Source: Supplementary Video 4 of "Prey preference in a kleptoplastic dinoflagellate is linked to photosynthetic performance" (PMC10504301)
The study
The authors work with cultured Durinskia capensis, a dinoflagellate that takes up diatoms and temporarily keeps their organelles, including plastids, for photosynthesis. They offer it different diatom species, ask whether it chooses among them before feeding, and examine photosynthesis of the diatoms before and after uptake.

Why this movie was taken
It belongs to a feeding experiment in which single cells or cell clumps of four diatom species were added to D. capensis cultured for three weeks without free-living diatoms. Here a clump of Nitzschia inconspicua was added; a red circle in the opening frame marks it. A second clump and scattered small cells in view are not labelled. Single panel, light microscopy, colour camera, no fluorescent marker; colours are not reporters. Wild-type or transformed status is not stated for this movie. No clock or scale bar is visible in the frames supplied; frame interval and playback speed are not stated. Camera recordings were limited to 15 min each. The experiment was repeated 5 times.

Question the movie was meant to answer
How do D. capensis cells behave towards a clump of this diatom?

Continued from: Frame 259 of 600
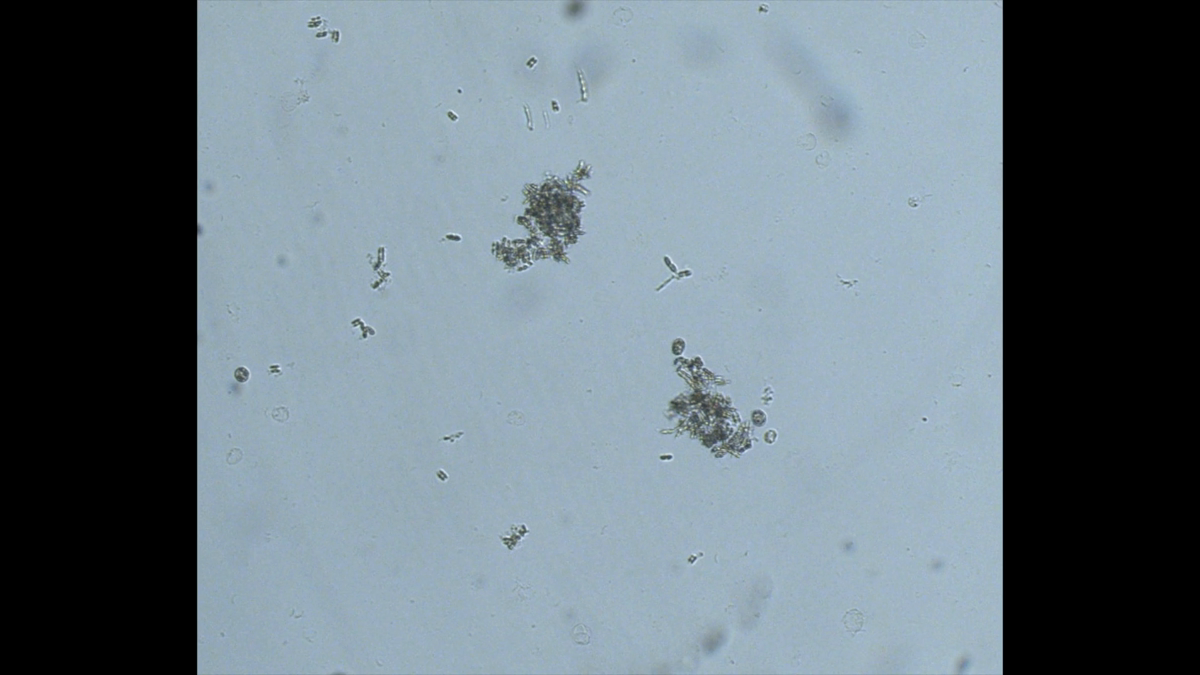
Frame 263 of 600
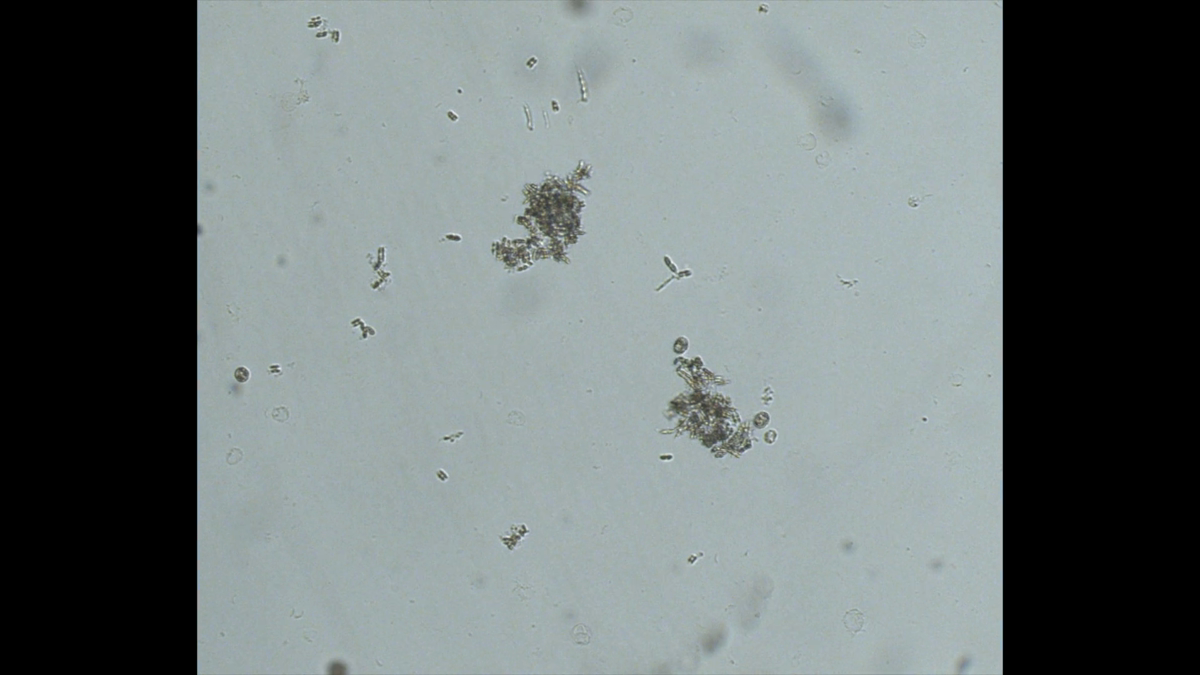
Both *D. capensis* occupants remain at the marked clump, continuing their close stay without visible feeding. The cell at the tip shifts slightly and looks rounder, consistent with a flattened body turning in place. The cell at the lower edge moves a little further outward, still beside its stationary neighbour, which keeps its position and outline. Such small movements could be local probing between excursions, though they could equally be idle jostling by beating flagella. Neither cell takes in a diatom or visibly changes its contents; the overall tint shift affects the whole field, so it says nothing about pigments.

One out-of-focus body, probably another swimmer at a different depth, appears at the lower border far from both clumps. Its pace cannot be judged, because only one new image falls in this interval. No new cell reaches either clump, and the interval is too short to test recruitment.

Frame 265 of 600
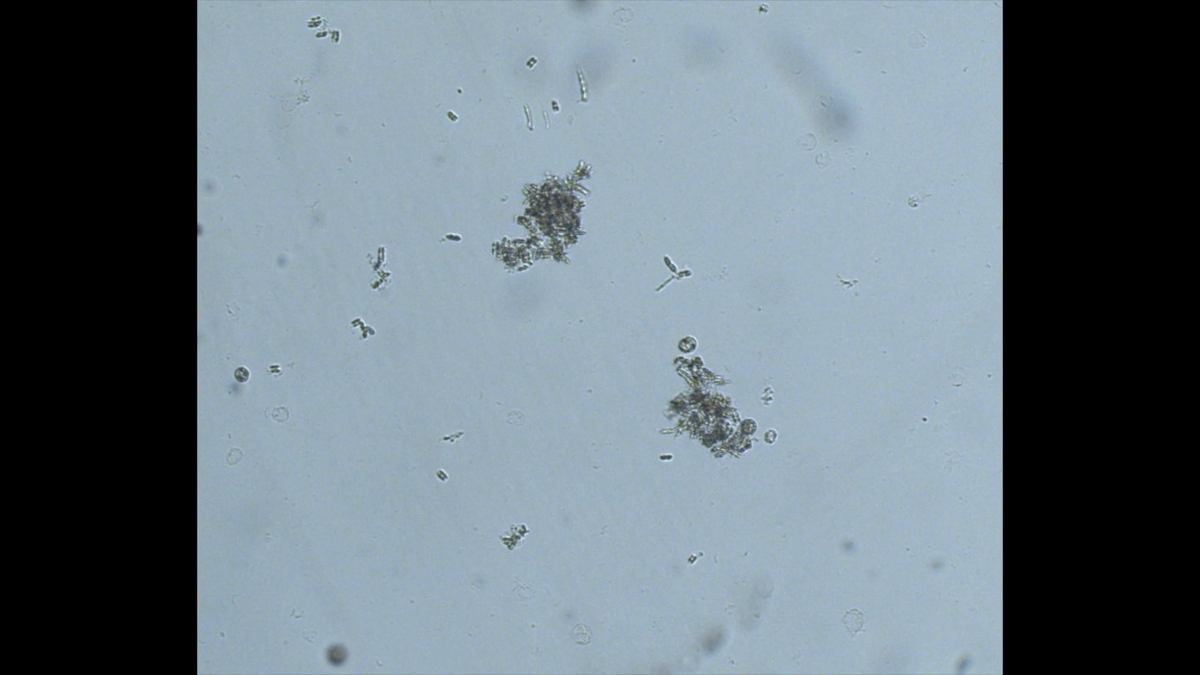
Both *D. capensis* occupants stay at the marked clump, and the lower one reverses its outward drift. It leaves its place beside the stationary neighbour and moves back until it overlaps the diatoms at the edge, while the neighbour does not shift. Movement by one cell alone rules out a general current and points to its own swimming. A return after so small an excursion fits a short-range cue or contact keeping the cell near prey, though overlap in projection does not prove touch. The tip cell shifts slightly sideways and shows a rounder face, as a flattened body would when turning in place, but it stays just off the outermost diatoms. Neither cell shows uptake.

The blurred body at the lower border moves into the field and becomes somewhat sharper, strengthening its reading as a swimmer changing depth. It is still far from both clumps, so its heading says nothing yet about attraction.

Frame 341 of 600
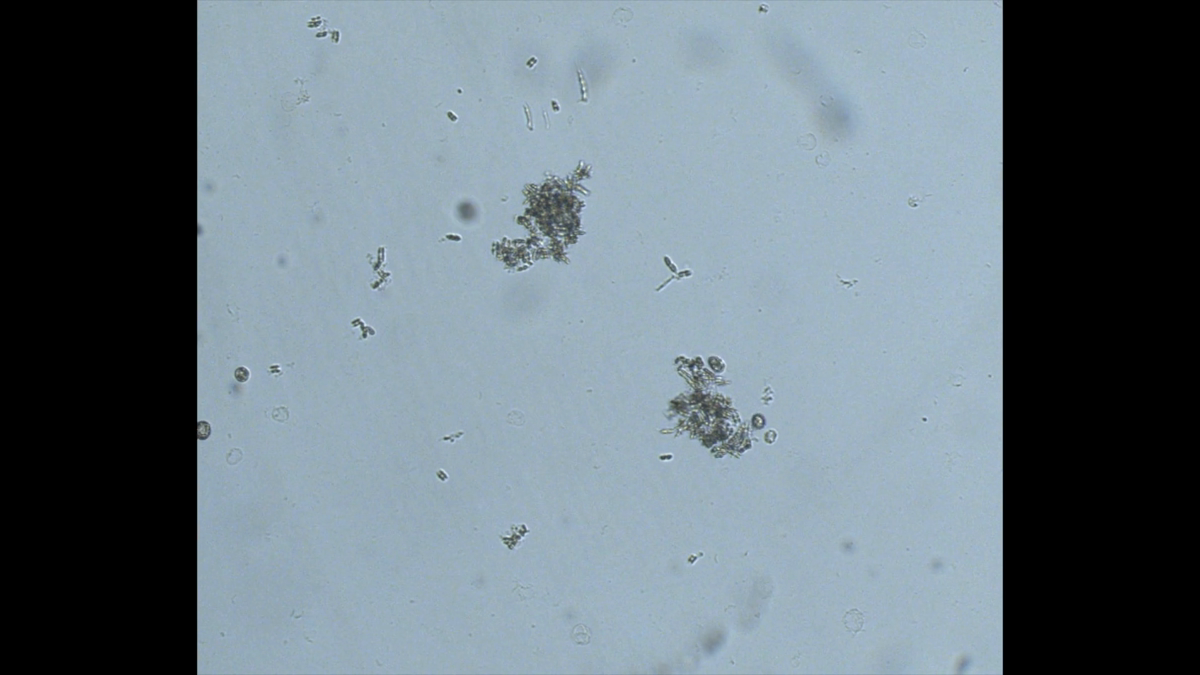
The two *D. capensis* occupants still hold to the marked clump, and the more mobile one now tours both sides of its tip. It loops out into open water, turns back onto the tip and slides in over its diatoms, where it is hard to make out for a moment. It then emerges as a rounded cell against the flank facing the unlabelled clump, stays there, and finally swings round outside the tip to its opposite side, where it shows an oval outline. Changing contact sites this way fits sampling several frustules rather than feeding on one. The other occupant repeatedly eases off the opposite edge, toward or beside its stationary neighbour, coming back in between, as if tethered by short-range cues or contact. Neither shows visible uptake.

The blurred swimmer from the lower border crosses steadily away from both clumps to the side edge, so its entry was not an approach. A sharply focused cell later at that edge may be the same one or a newcomer. Another out-of-focus cell descends beside the unlabelled clump, near in projection but probably at another depth. Recruitment therefore remains unsupported.

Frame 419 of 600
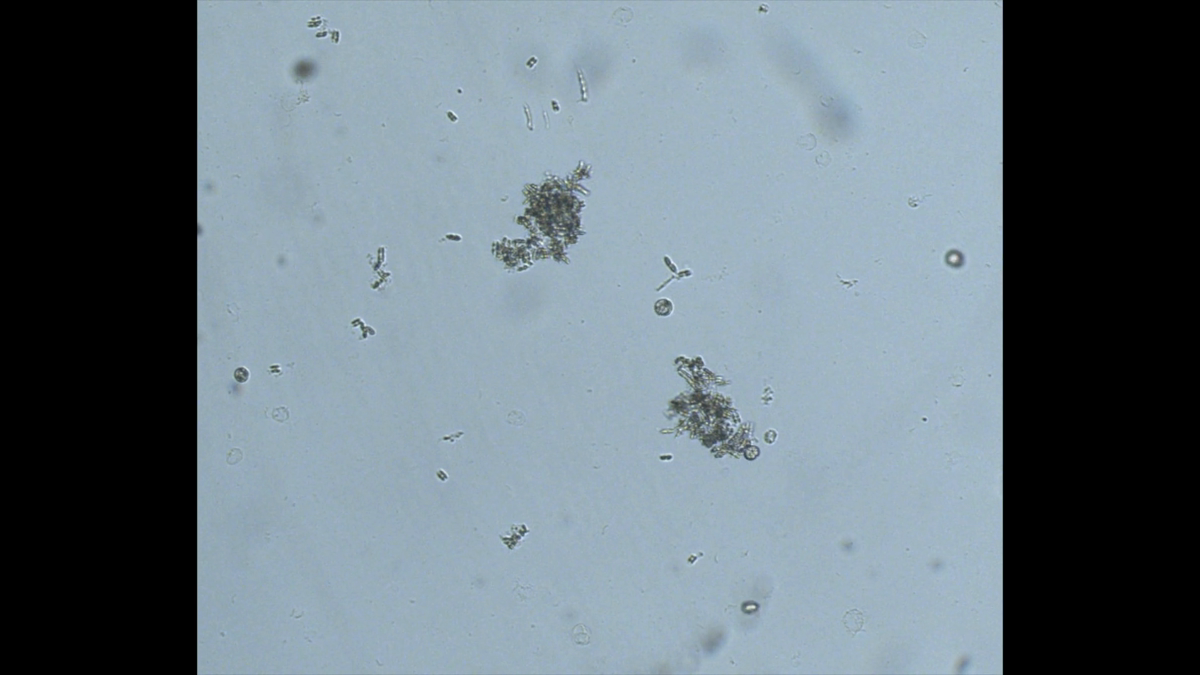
The more mobile *D. capensis* occupant now leaves the marked clump, so its long inspection ends, for now, without visible feeding. It first works along the upper flank and back to the tip, then moves into open water toward a small diatom trio. Its steps shorten until it almost stops just short of them, while another swimmer below keeps an even pace, so the slowing is this cell's own. It could be sensing new prey by short-range cues, or pausing by chance. This is its farthest excursion yet, which weakens the idea that the clump holds it tightly.

The second occupant travels across the clump itself. It moves in from the edge as a bright-centred, out-of-focus body, so it is above or below the sharp diatoms; it shifts about over them, fades twice, and comes out at the clump's lower end, where it stays with only small shifts. Continual movement through depth argues against a fixed feeding site, though its contacts cannot be resolved and no uptake is visible. The out-of-focus swimmer beside the unlabelled clump carries on past and away. Other swimmers cross the margins on differing headings and none joins either clump, so recruitment remains unsupported.

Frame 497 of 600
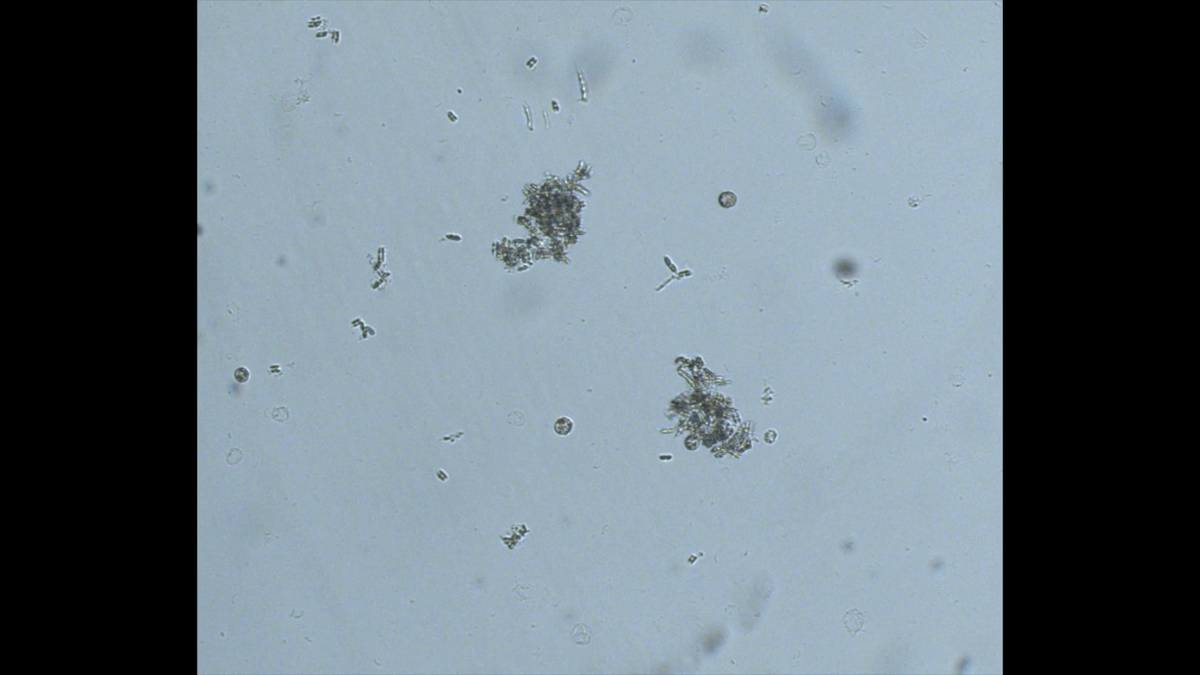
The first long-stay *D. capensis* cell gives up both the small diatom trio and, for now, the marked clump. It swims away without reaching the trio, passes the clump's flank at a distance, and ends farther out in open water. The pause that looked like possible prey sensing therefore led to no contact, and any hold the clump exerts is probably short-range.

The second occupant behaves differently. It slips just off the clump's lower end, turns back, and roams over the lower half of the mass as a blurred body, pausing at one site before shifting to another. It then emerges at the lower edge again and moves over the opposite lower flank. Its changing focus places it above or below the sharp diatoms for part of this time. That wandering fits repeated sampling by contact or short-range cues; uptake is still not visible.

One sharply focused swimmer travels from the side toward the unlabelled clump at an even pace, turning oval and round as a flattened body would when rolling. Another crosses between the clumps about four times faster, out of focus, passing the trio without slowing. No newcomer joins the marked clump, so recruitment remains unsupported.

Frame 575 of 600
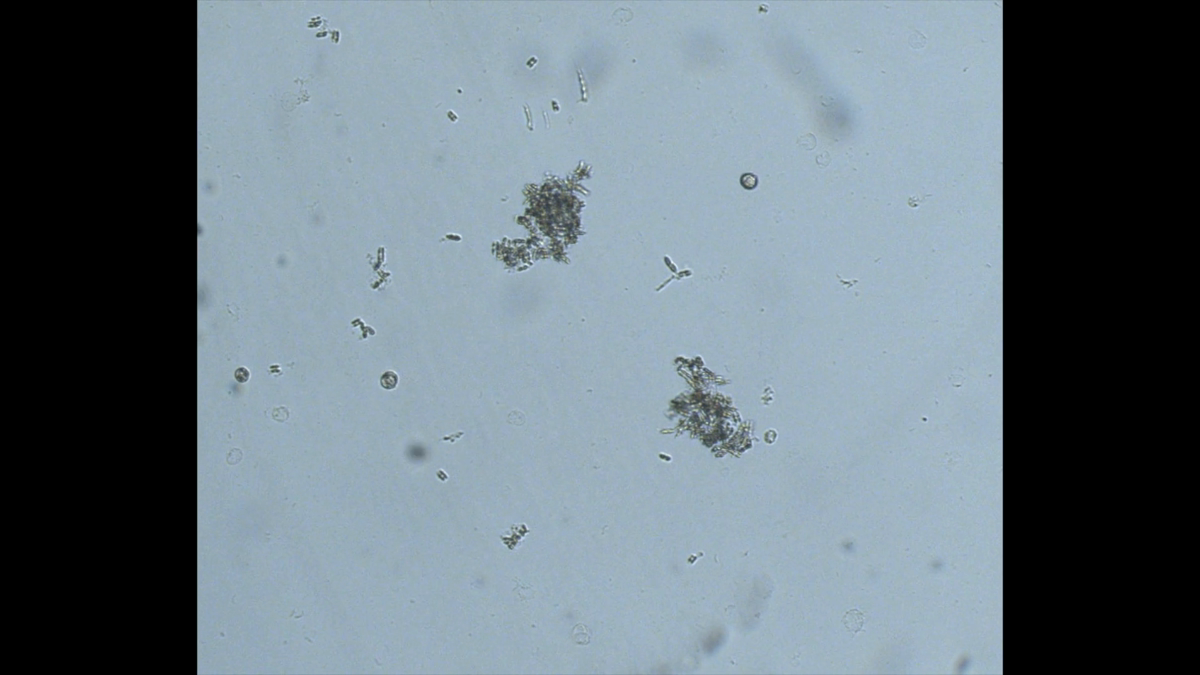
The marked clump loses its last visible mobile *D. capensis* cell, so inspection ends, for now, without visible feeding. The second occupant drops from the lower flank to a small free diatom beside the clump and overlaps its end, goes back to the clump, then visits the same diatom again and swims off, later faster and out of focus. The diatom swivels as the cell leaves the second time, probably pushed by the cell or its flagellar current, and is left behind with no visible loss of contents. This brief double visit looks like a test of single prey, abandoned at once. The stationary neighbour stays. The clump thus held cells for a long visit but did not keep them, as expected if contact or short-range cues prolong inspection without triggering uptake. The first occupant keeps swimming away.

The sharply focused swimmer pauses between the unlabelled clump and the diatom trio while other cells move, then makes for the trio about twice as fast as before, pauses again right beside it, and turns away, leaving it unchanged. Two halts near prey could be sensing or chance reorientation. The fast swimmer exits, and two others only cross the margins, so recruitment remains unsupported.

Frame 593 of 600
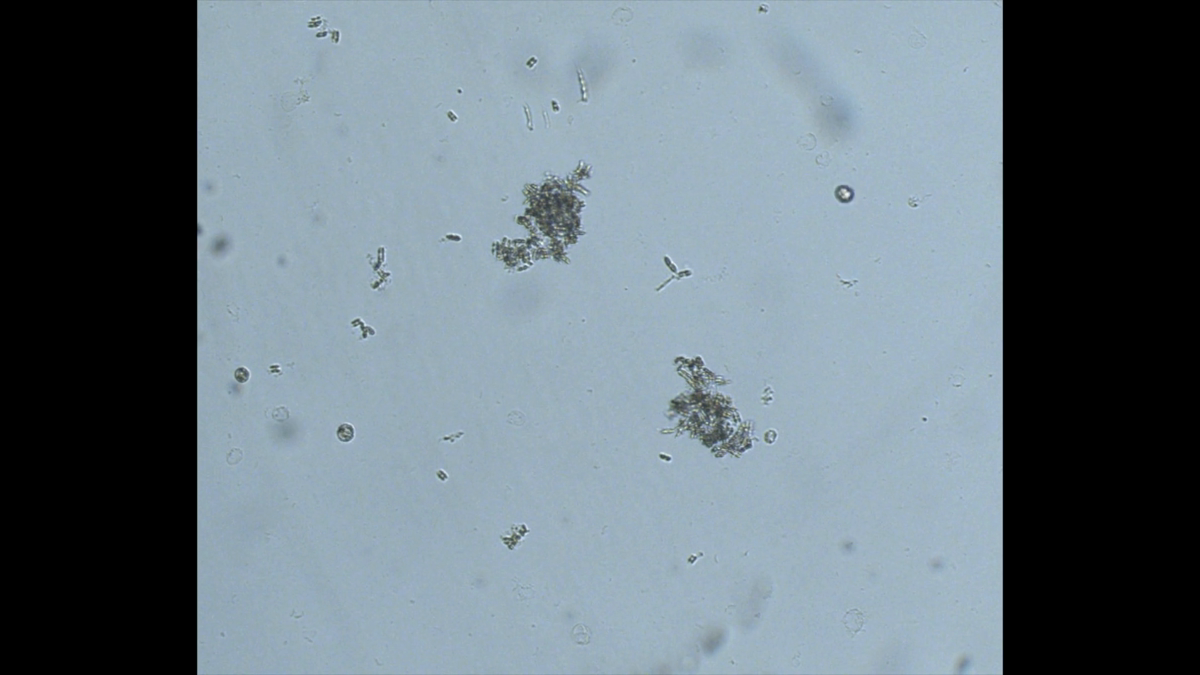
The *D. capensis* cells are back to dispersed swimming, and none re-engages the marked clump. The focused swimmer that had turned back near the diatom trio keeps moving away from both clumps. Its path bends first one way and then the other, while its outline turns from round to oval and back, as a flattened body would look when rolling. On the opposite side, the first long-stay occupant stops briefly in open water, far from the clumps, then swims on away. Since it can halt there too, a pause alone does not prove prey sensing. The second occupant, out of focus, travels in a similar direction and blurs further, so it is probably changing depth. A third cell edges in from the side border, still far from prey.

The stationary neighbour remains beside the clump, and the diatoms there look unchanged. With no visible return or uptake, the earlier visits look like inspection without feeding, probably governed by contact or short-range cues, though a cell hidden within the mass cannot be excluded. Whether this reflects rejection of *N. inconspicua* or low feeding motivation cannot be judged from this movie alone.

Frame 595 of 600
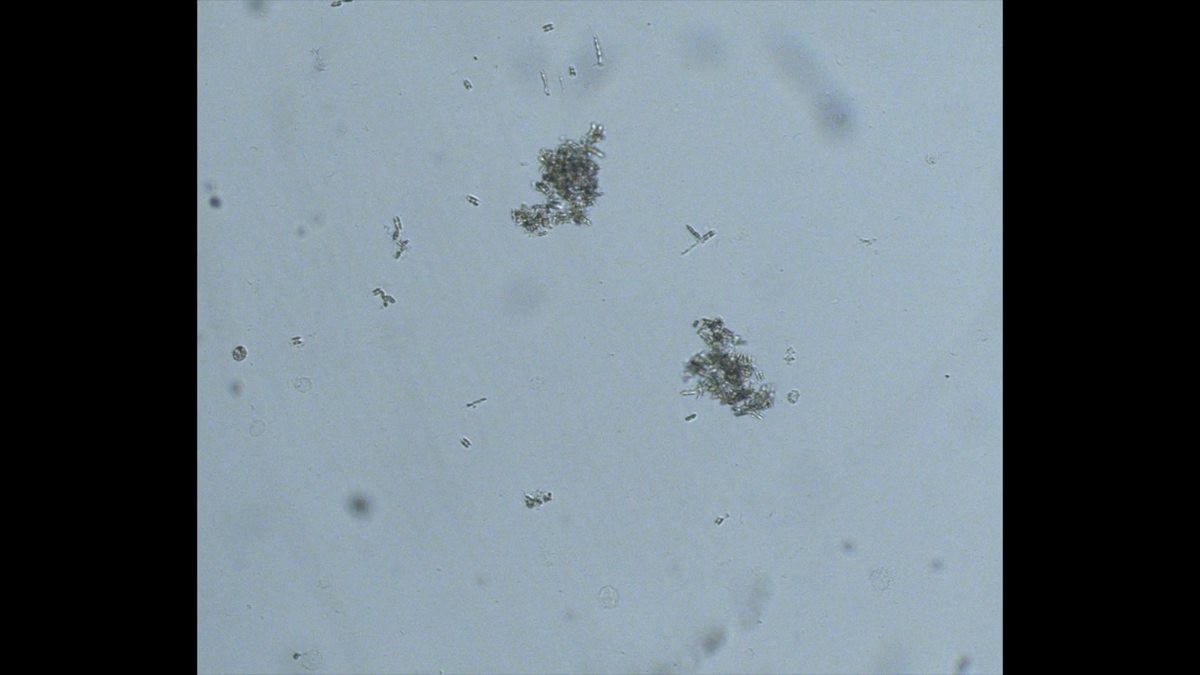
The swimming *D. capensis* cells are still dispersed, and none has joined either clump. The recording very probably skips time here: the slide shifts and turns slightly, the focus and brightness change, and the three swimmers just followed vanish at once, although each was several times farther from the border than any cell moves between images. Both clumps, the loose diatoms and the pale outlines shift together, so neither diatom gliding nor water flow is needed to explain that.

One pigmented round cell near the side border, motionless until now, lies about one cell diameter from where the slide shift alone would put it. If it is the same cell, it was alive or was pushed during the gap; otherwise another has replaced it. A blurred cell hangs in the open water, far from the marked clump, and could be an earlier cell or a newcomer.

The marked clump stays intact, with its stationary neighbour in the same place beside it. That fits a settled, inactive cell or an empty covering rather than a feeding one. The altered look of the diatoms follows the change of focus, so it is no evidence of consumption.

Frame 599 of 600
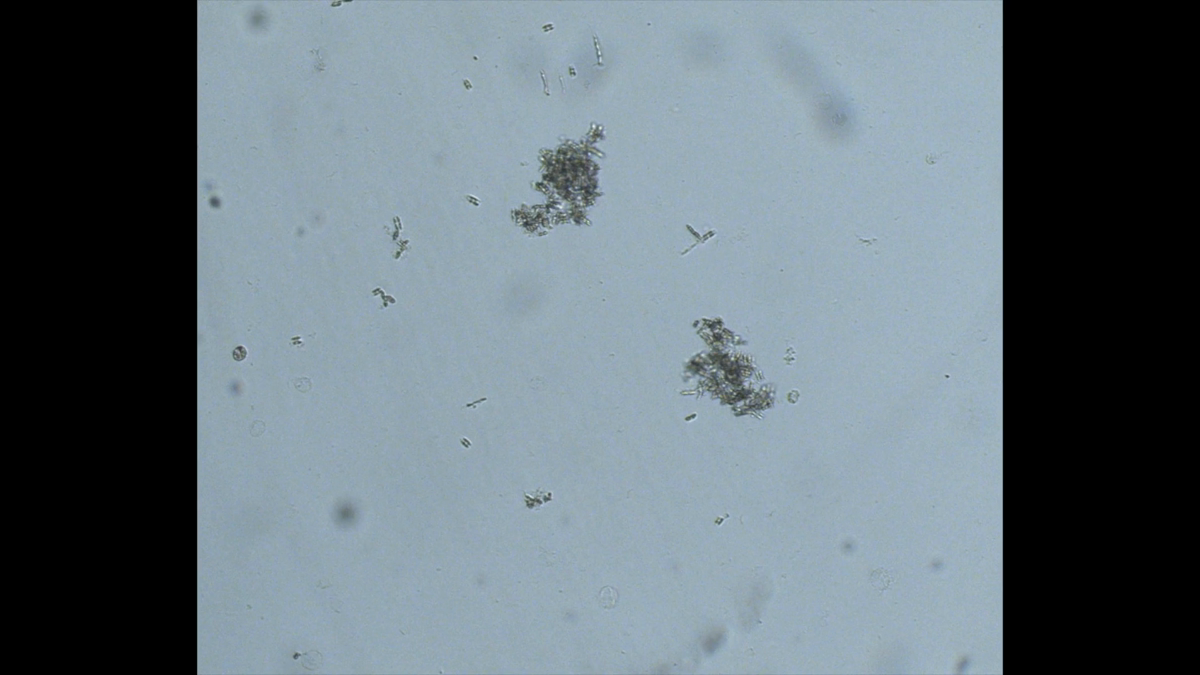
The *D. capensis* cells end the movie dispersed, with none visibly gathering at either *N. inconspicua* clump. The blurred swimmer in open water moves a short way and stays out of focus, so it is still swimming at another depth. A second blurred body edges in from the far border, also distant from the clumps. The sharply focused round cell near the side keeps its position, so it may be resting or turning in place. Only one new image falls in this interval, so nothing more about pace can be read.

The marked clump and its stationary neighbour are unchanged. Across the movie, cells met this diatom, worked over it for varying times and left without visible uptake. The study's own caption describes these encounters as several attacks followed by departure without feeding, which the movements here fit, though the attack itself, a peduncle or a pierced frustule, is not resolved. Contact or short-range cues may hold cells briefly without triggering feeding or recruiting others. Whether that is rejection of this species, or cells not ready to feed, cannot be settled by this movie alone.

